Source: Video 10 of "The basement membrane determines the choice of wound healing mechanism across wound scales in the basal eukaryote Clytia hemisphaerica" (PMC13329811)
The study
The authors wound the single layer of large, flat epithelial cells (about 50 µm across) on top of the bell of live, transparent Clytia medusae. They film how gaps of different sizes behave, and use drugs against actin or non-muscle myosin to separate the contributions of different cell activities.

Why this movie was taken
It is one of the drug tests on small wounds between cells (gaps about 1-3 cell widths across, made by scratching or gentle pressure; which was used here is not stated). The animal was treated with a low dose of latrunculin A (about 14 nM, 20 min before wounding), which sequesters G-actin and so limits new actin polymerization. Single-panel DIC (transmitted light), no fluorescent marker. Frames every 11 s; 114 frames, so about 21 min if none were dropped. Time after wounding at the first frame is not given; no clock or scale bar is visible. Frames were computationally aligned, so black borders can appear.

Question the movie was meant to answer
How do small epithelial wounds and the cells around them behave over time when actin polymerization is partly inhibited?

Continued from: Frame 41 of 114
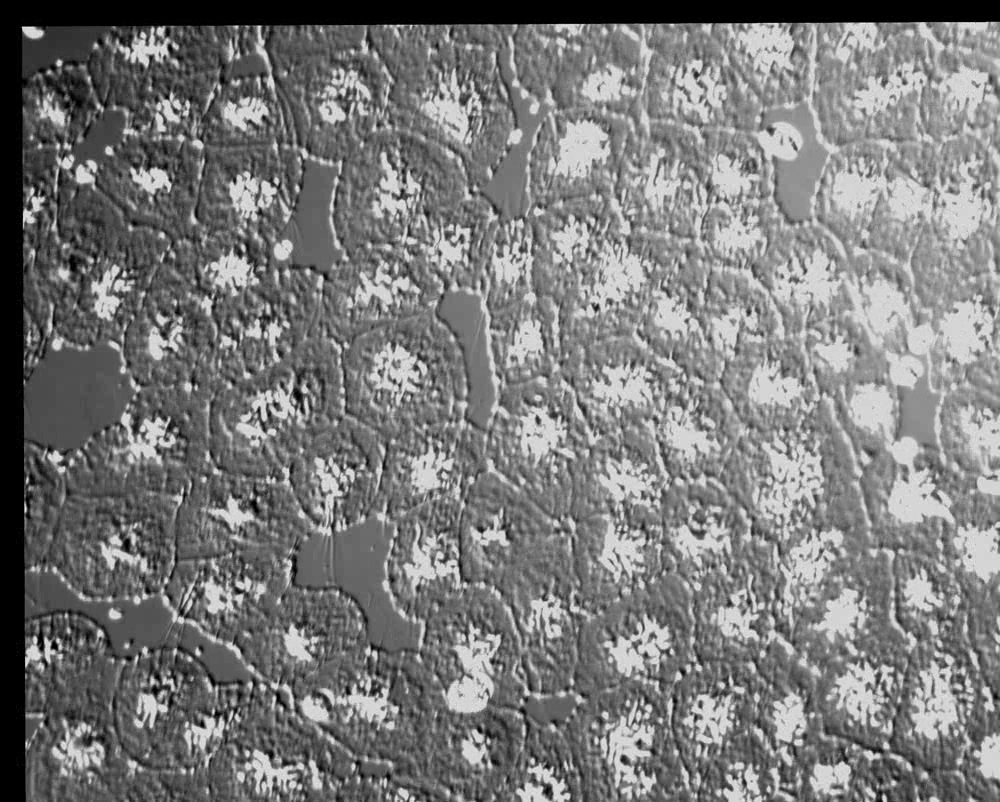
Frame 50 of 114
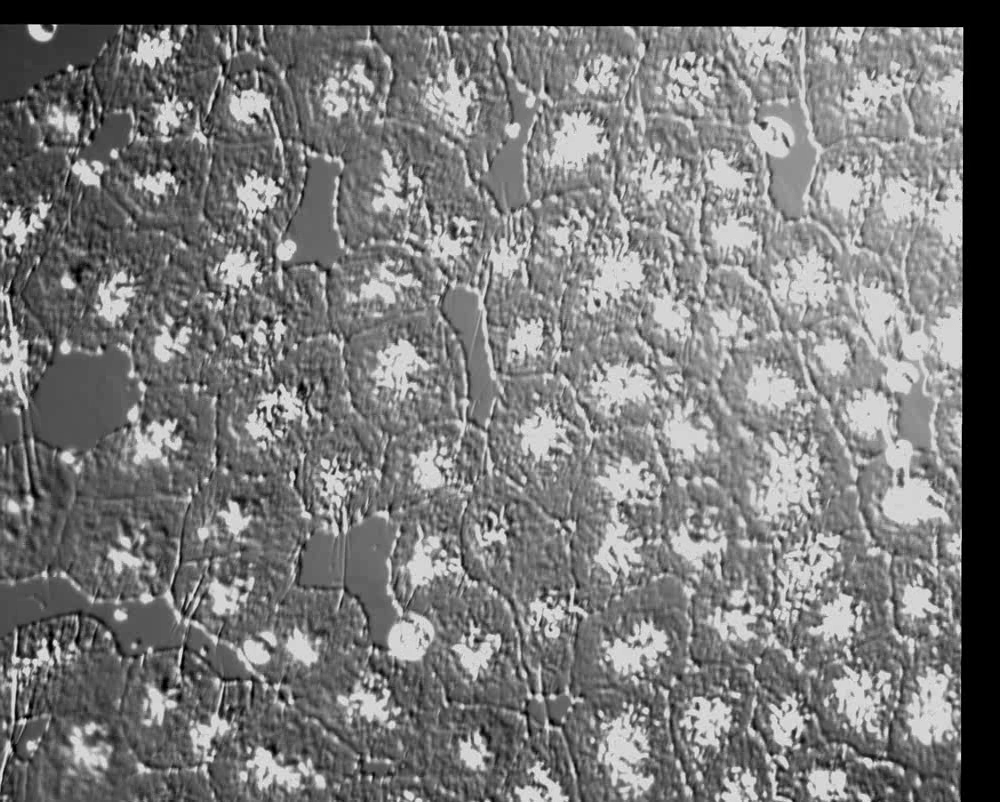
The epithelium narrows its gaps while the sheet and its substrate shorten together, which makes true healing hard to separate from compression. Over these 99 s cells on the left and right flanks move toward the centre, bringing the sheet about 2% shorter along that axis. Creases running roughly across it sharpen through the L-shaped, central and lower-left gaps and reach the bottom gap. The mesoglea is therefore probably buckling under renewed compression, which weakens the idea that it was only redistributing strain.

The central, upper and right-hand gaps lose about 15% of their bare floor, and the bottom gap about half, partly because a crease now splits it. If the empty gaps take up most of the shortening, compression alone could explain the wide ones; equally, contracting margins could be drawing the cells together. The tiny gap near the top left has become hard to distinguish in this softer focus. The upper-left and large left gaps barely change, no lamellipodium is resolved, and the sheet does not tear.

Both loose bodies drift the same way by similar distances, consistent with fluid transport. They now cover the tips of the L-shaped gap's lower arm and the lower-left tail, so closure there cannot be judged.

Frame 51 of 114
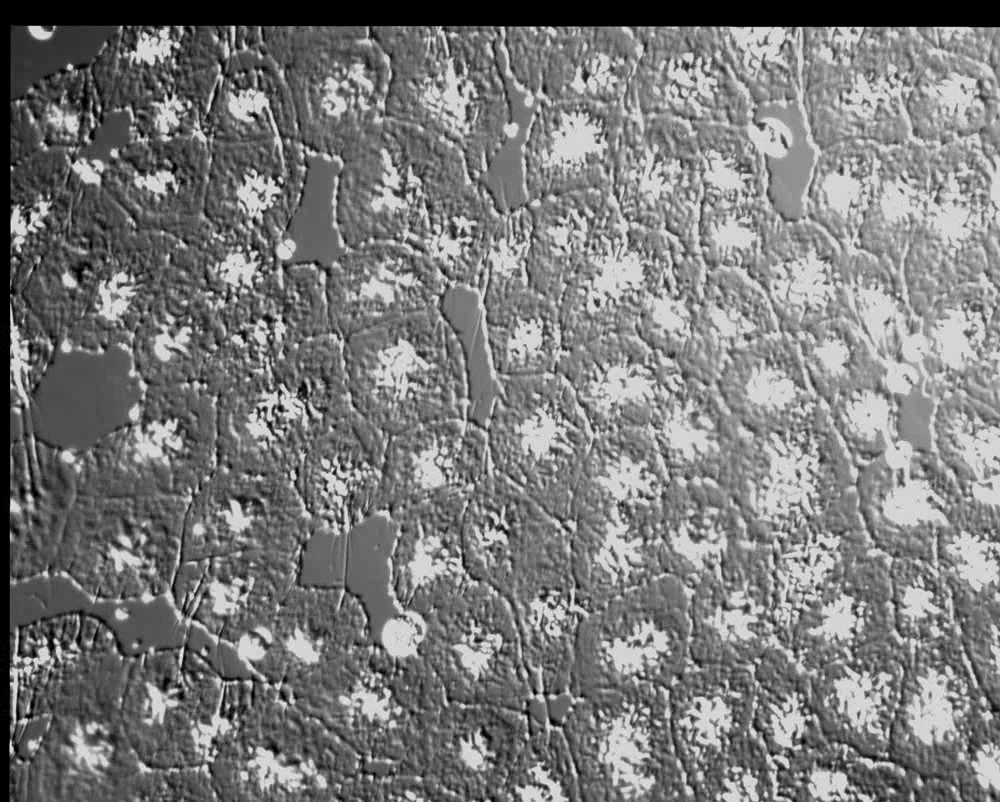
The epithelium neither closes nor opens its gaps measurably over these 11 s. Margins, junctions and granule clusters keep their relative positions, and the creases through the L-shaped, central and lower-left gaps persist without obvious sharpening, so the mesoglea probably remains compressed but has not visibly shortened further. That the gaps hold steady while compression does fits the idea that the recent slimming was partly passive, though one interval is too short to exclude slow protrusion under limited G-actin.

The field jump brings back spread, joined cells beyond the right-hand gap. The sheet moves as one piece, so this is animal or stage displacement and not migration. That gap's floor is still bare, with its remnants attached to the margin.

The two loose bodies slip slightly the same way relative to the cells. The larger one slips about as far as in quiet intervals, so it has kept its steady drift through the jump. They still obscure the tips of the L-shaped gap's arm and the lower-left tail.

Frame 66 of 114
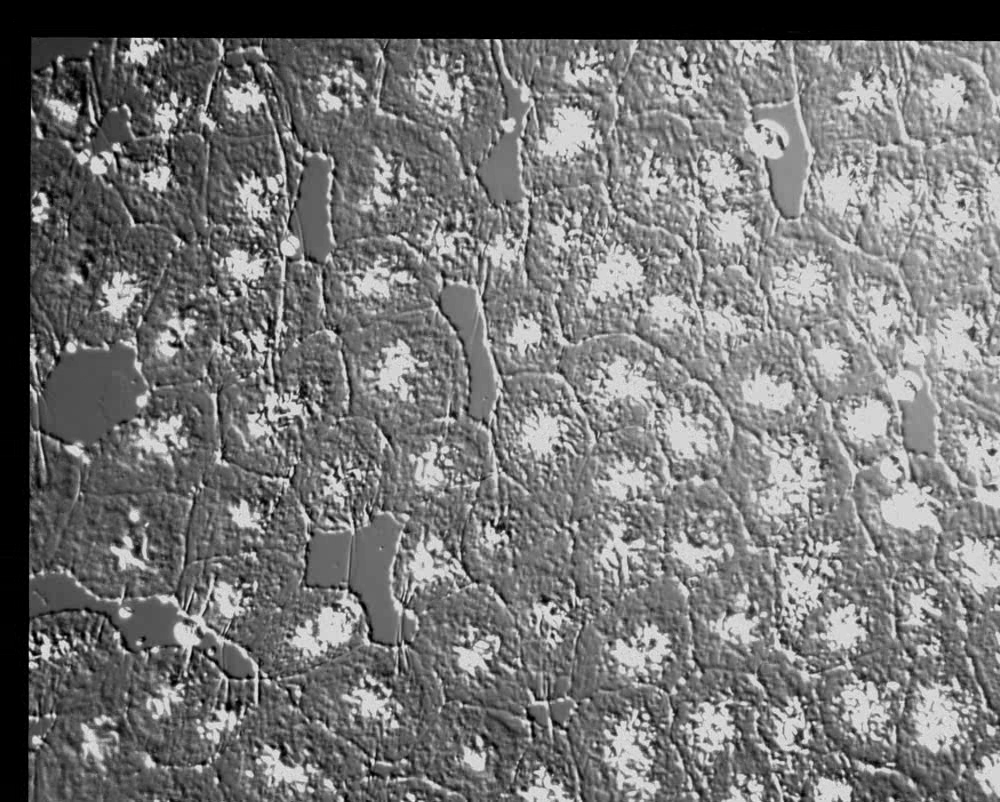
A fold in the substrate, more than margin advance, now narrows the upper-left gap. Over these 165 s its wide-based outline becomes a slim strip, but the new straight edge lines up with a long crease running beside the gap. A narrow triangle of smooth floor still lies between that line and the refractile body at the old corner. The lost floor is therefore probably tucked into the crease and not covered by cells.

Elsewhere the cells on the right side of the field spread slightly apart again, and the central and upper gaps stop narrowing and even widen a little, as expected if part of their earlier slimming was passive. The left flank still edges inward, so strain across the bell is uneven. At the lower-left gap, opposing margins pinch the neck of the tail and nearly isolate an oval pocket, where the closing distance is shortest. The small wound near the top left shrinks to a slit, while the large left gap loses about a tenth of its floor. No lamellipodium is resolved.

The loose bodies drift clear of the lower-left pocket and the L-shaped gap's lower arm, showing that both still expose matrix. A rounded body at the lower end of the right-hand gap slides off the margin onto the neighbouring cell, so not all remnants there are firmly attached.

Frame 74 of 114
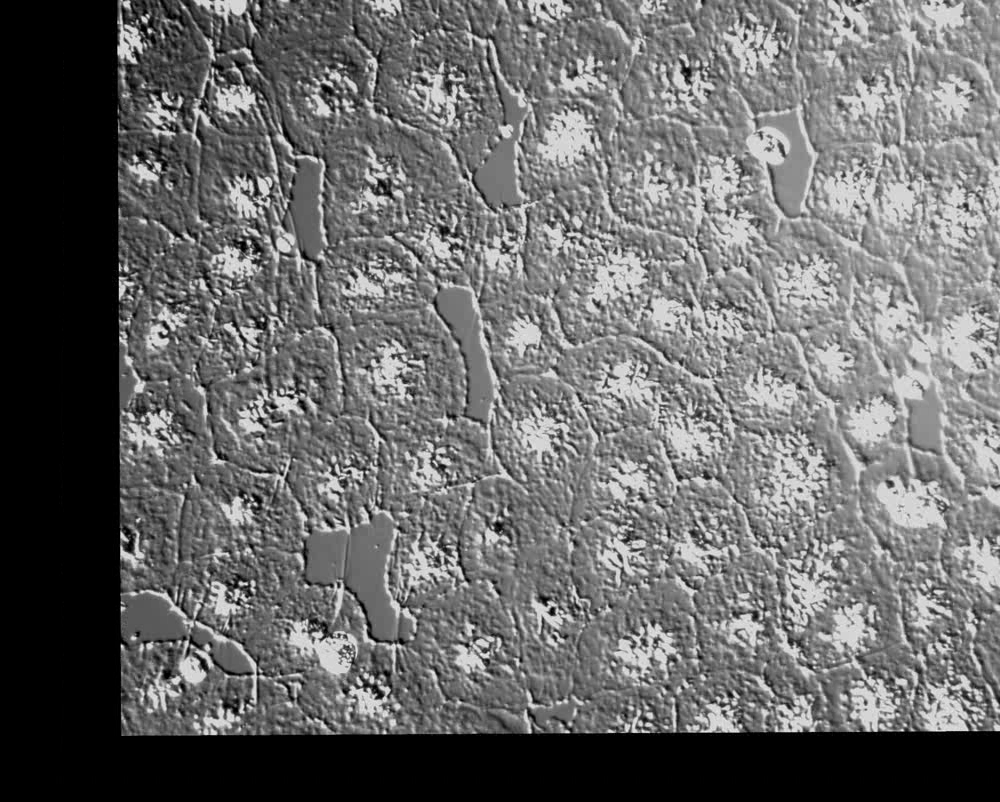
The bell surface relaxes out of its earlier compression while the epithelium keeps most of its gap margins in place. Over these 88 s cells on the two flanks move apart by about 2% of their spacing, and the creases below the upper-left gap, around the ends of the central gap and through the bottom gap fade. A few faint creases now run at an angle to the old ones, so the main strain direction in the mesoglea may be changing.

The relaxation tests the earlier narrowing. The cells flanking the central gap move apart by several per cent, yet that gap does not widen, so its margins have probably advanced over matrix despite limited G-actin. The upper-left gap stays slim, but a crease still runs along its edge beside the refractile body, so floor may remain hidden there. The small loose body slips off the neck of the lower-left tail, where the opposing margins remain close but appear not to have sealed.

The L-shaped and right-hand gaps barely change, again without resolved lamellipodia, and the cells stay joined. The large left gap has mostly left the field, so its progress cannot be judged.

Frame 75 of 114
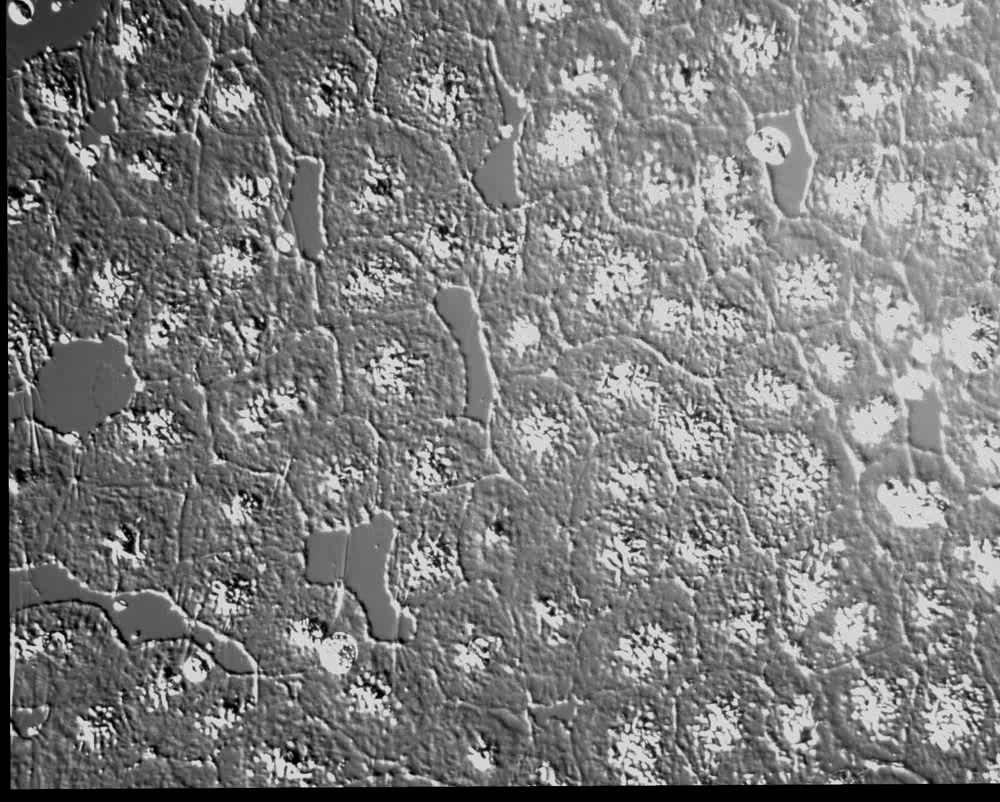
The epithelium neither closes nor widens its gaps measurably over these 11 s. Margins, junctions, granule clusters and creases in the shared area keep their relative positions. The upper-left gap stays slim and the neck of the lower-left tail stays pinched but unsealed, so the recent relaxation has not visibly pulled either margin back.

The field jump, again displacement of the animal or stage and not migration, returns the left flank to view. The large left gap is still bare matrix, bordered by spread, joined cells with a slightly scalloped edge and no resolved lamellipodium. It now exposes about a third less floor than at the start, so widely separated margins do make headway under limited G-actin, but slowly; part of its outer end may be folded away. Straight creases remain along its outer side, so the mesoglea has probably not relaxed evenly. Near the top left, the debris-lined wound is still open though much smaller, while the tiny gap above it, which I thought might be sealing, is now only a faint outline.

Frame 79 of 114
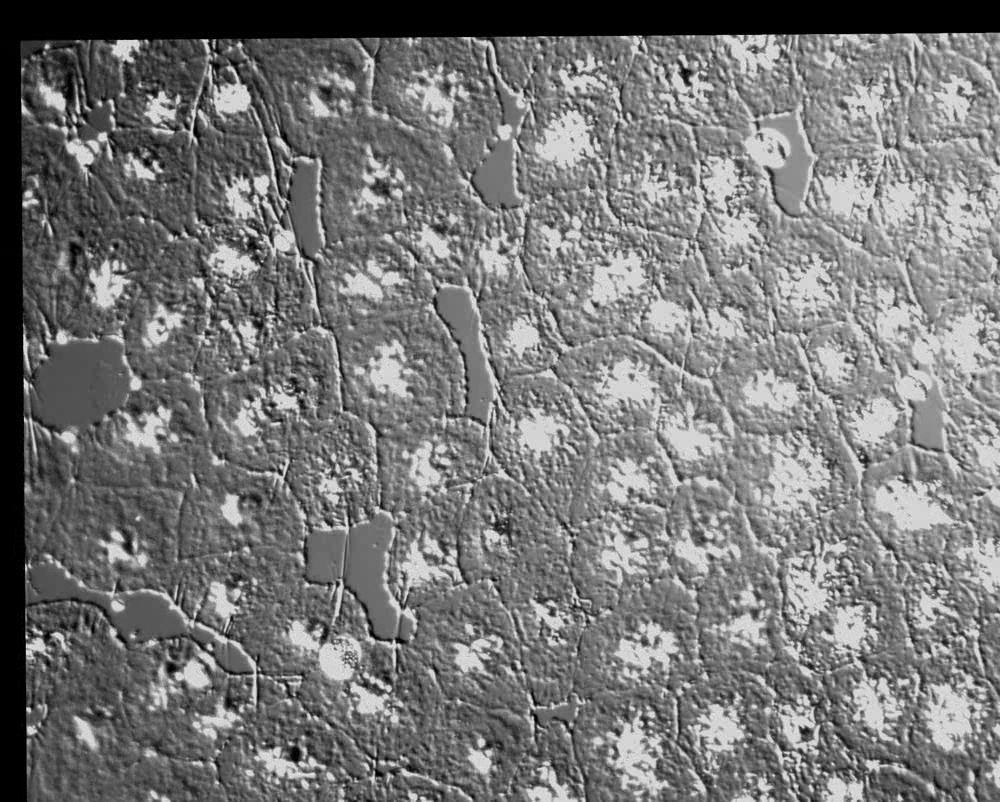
The epithelium makes little measurable progress over these 44 s. The upper-left gap stays slim, the neck of the lower-left tail stays pinched without clear sealing, and the large left, L-shaped and central gaps keep their outlines. The cells remain joined and no lamellipodium is resolved, as expected if protrusion is slow under limited G-actin, though a stall would look the same over this time. The small patch of bare floor near the top left is still there, so that wound is not sealed.

Creases beside the upper-left gap and below the central gap look crisper. The central granule clusters lose their fine grain as the focus shifts, probably toward the mesoglea, so this is weak evidence for renewed compression; the flanks do not clearly move inward. The gap margins stay put either way. The two loose bodies barely move relative to the cells, so any flow in the overlying fluid is probably weak now.

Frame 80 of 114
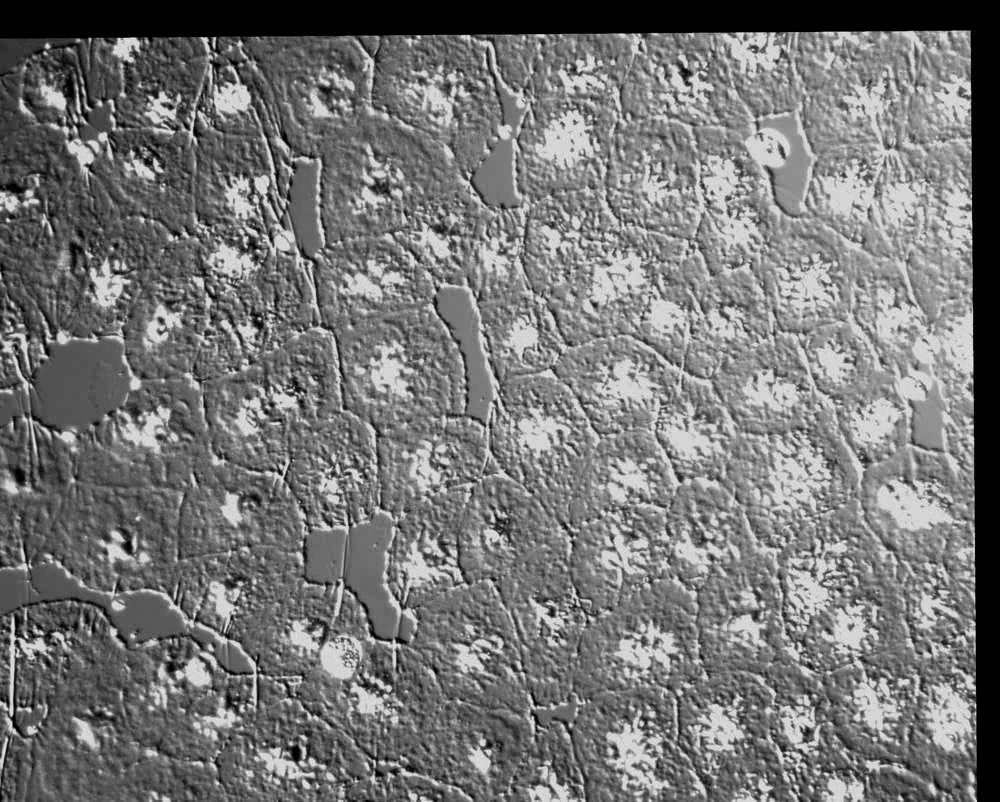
The epithelium neither closes nor widens its gaps measurably over these 11 s. The margins, junctions and granule clusters in the shared area keep their relative positions, the upper-left gap stays slim, and the neck of the lower-left tail stays pinched without clear sealing. The field shifts again, but the sheet moves as one piece, so the animal or stage moved and the cells did not migrate.

The shift brings more of the left flank into view. The lower-left wound continues outward as bare matrix, and another smooth patch lies just beyond the large left gap, separated from it by a narrow creased strip. Because that gap reached farther out at the start, the patch may be part of the same wound, cut off by folds. Bare matrix is thus still plentiful on this flank, consistent with slow and incomplete coverage of wide gaps under limited G-actin. Straight creases run beside both wounds, so the mesoglea there is probably still strained, yet the bordering cells remain spread and joined. The loose bodies hardly move relative to the cells, so fluid drift remains weak.

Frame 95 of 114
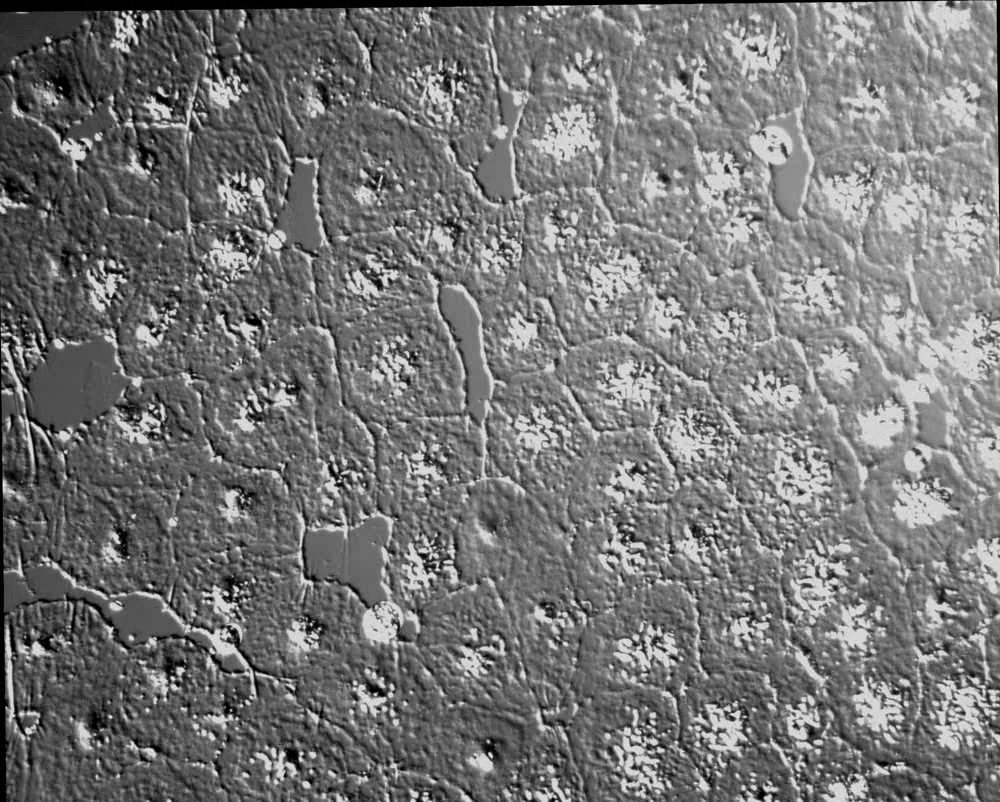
The bell surface keeps relaxing slightly, which separates folded-away gaps from true closure. Creases fade beside the upper-left gap and through the L-shaped gap, and cells on opposite flanks move a little farther apart. As this happens, the upper-left gap regains its broad base, with the refractile body back at its corner, confirming that much of its earlier narrowing was floor tucked into a crease.

Other margins gain ground despite the relaxation. Cells around the bottom gap have come together until little bare matrix is visible, with short creases fanning from it. The lower-left gap thins into pockets joined by narrow channels. The central gap loses about 10% of its floor and the upper gap nearly 20%, although their neighbours have not moved closer. Slow residual protrusion or edge contraction probably accounts for this despite limited G-actin; DIC cannot tell which, or show sealed junctions. The large left gap changes least, and no lamellipodium is resolved.

The central granule clusters look smaller and less refractile in many cells, while borders stay crisp. The cells may be thinning or shifting granules, though drifting focus could contribute. The loose bodies drift together, one now crossing the L-shaped gap's lower arm and another the lower-left neck, hiding possible closure there.

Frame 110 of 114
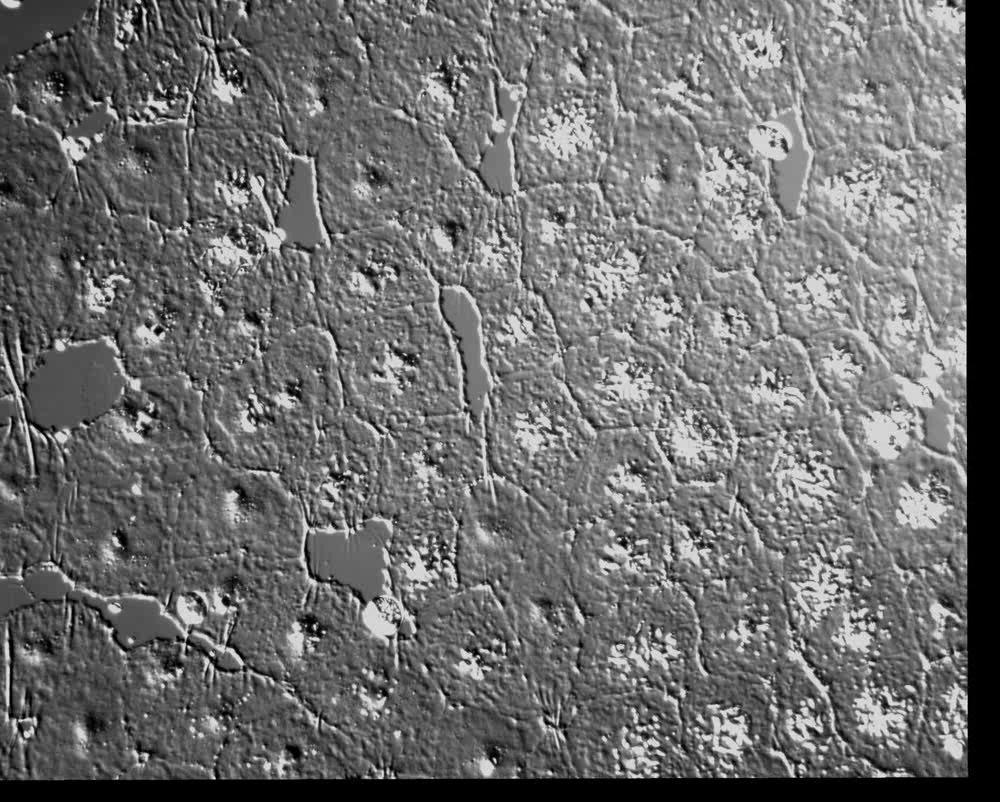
The bottom wound now looks puckered shut. Fine creases radiate from the point where its last bare matrix was visible, as expected if the surrounding cells pull inward on one spot. In untreated Clytia, similar puckers mark actomyosin contraction of newly closed wounds, and blebbistatin abolishes it (PMC5735930). Residual actomyosin could therefore supply this force despite limited G-actin, although buckling of the mesoglea could add to it, and DIC cannot show a sealed junction. Similar short creases fan out near the top-left wounds and below the upper gap.

Elsewhere closure continues slowly over these 165 s. The central, upper and L-shaped gaps each lose about 15% of their visible floor, though debris hides part of the last one, and the large left gap loses its angular corners. The spacing of the cells across the field hardly changes, so compression of the whole surface is an unlikely cause and edge tension or slow advance is plausible; local creases could still hide some floor. The broad wounds remain open, without resolved lamellipodia.

A rounded body near the lower end of the right-hand gap slides over the neighbouring cell. Debris leaving the lower-left neck shows its small pockets still open.

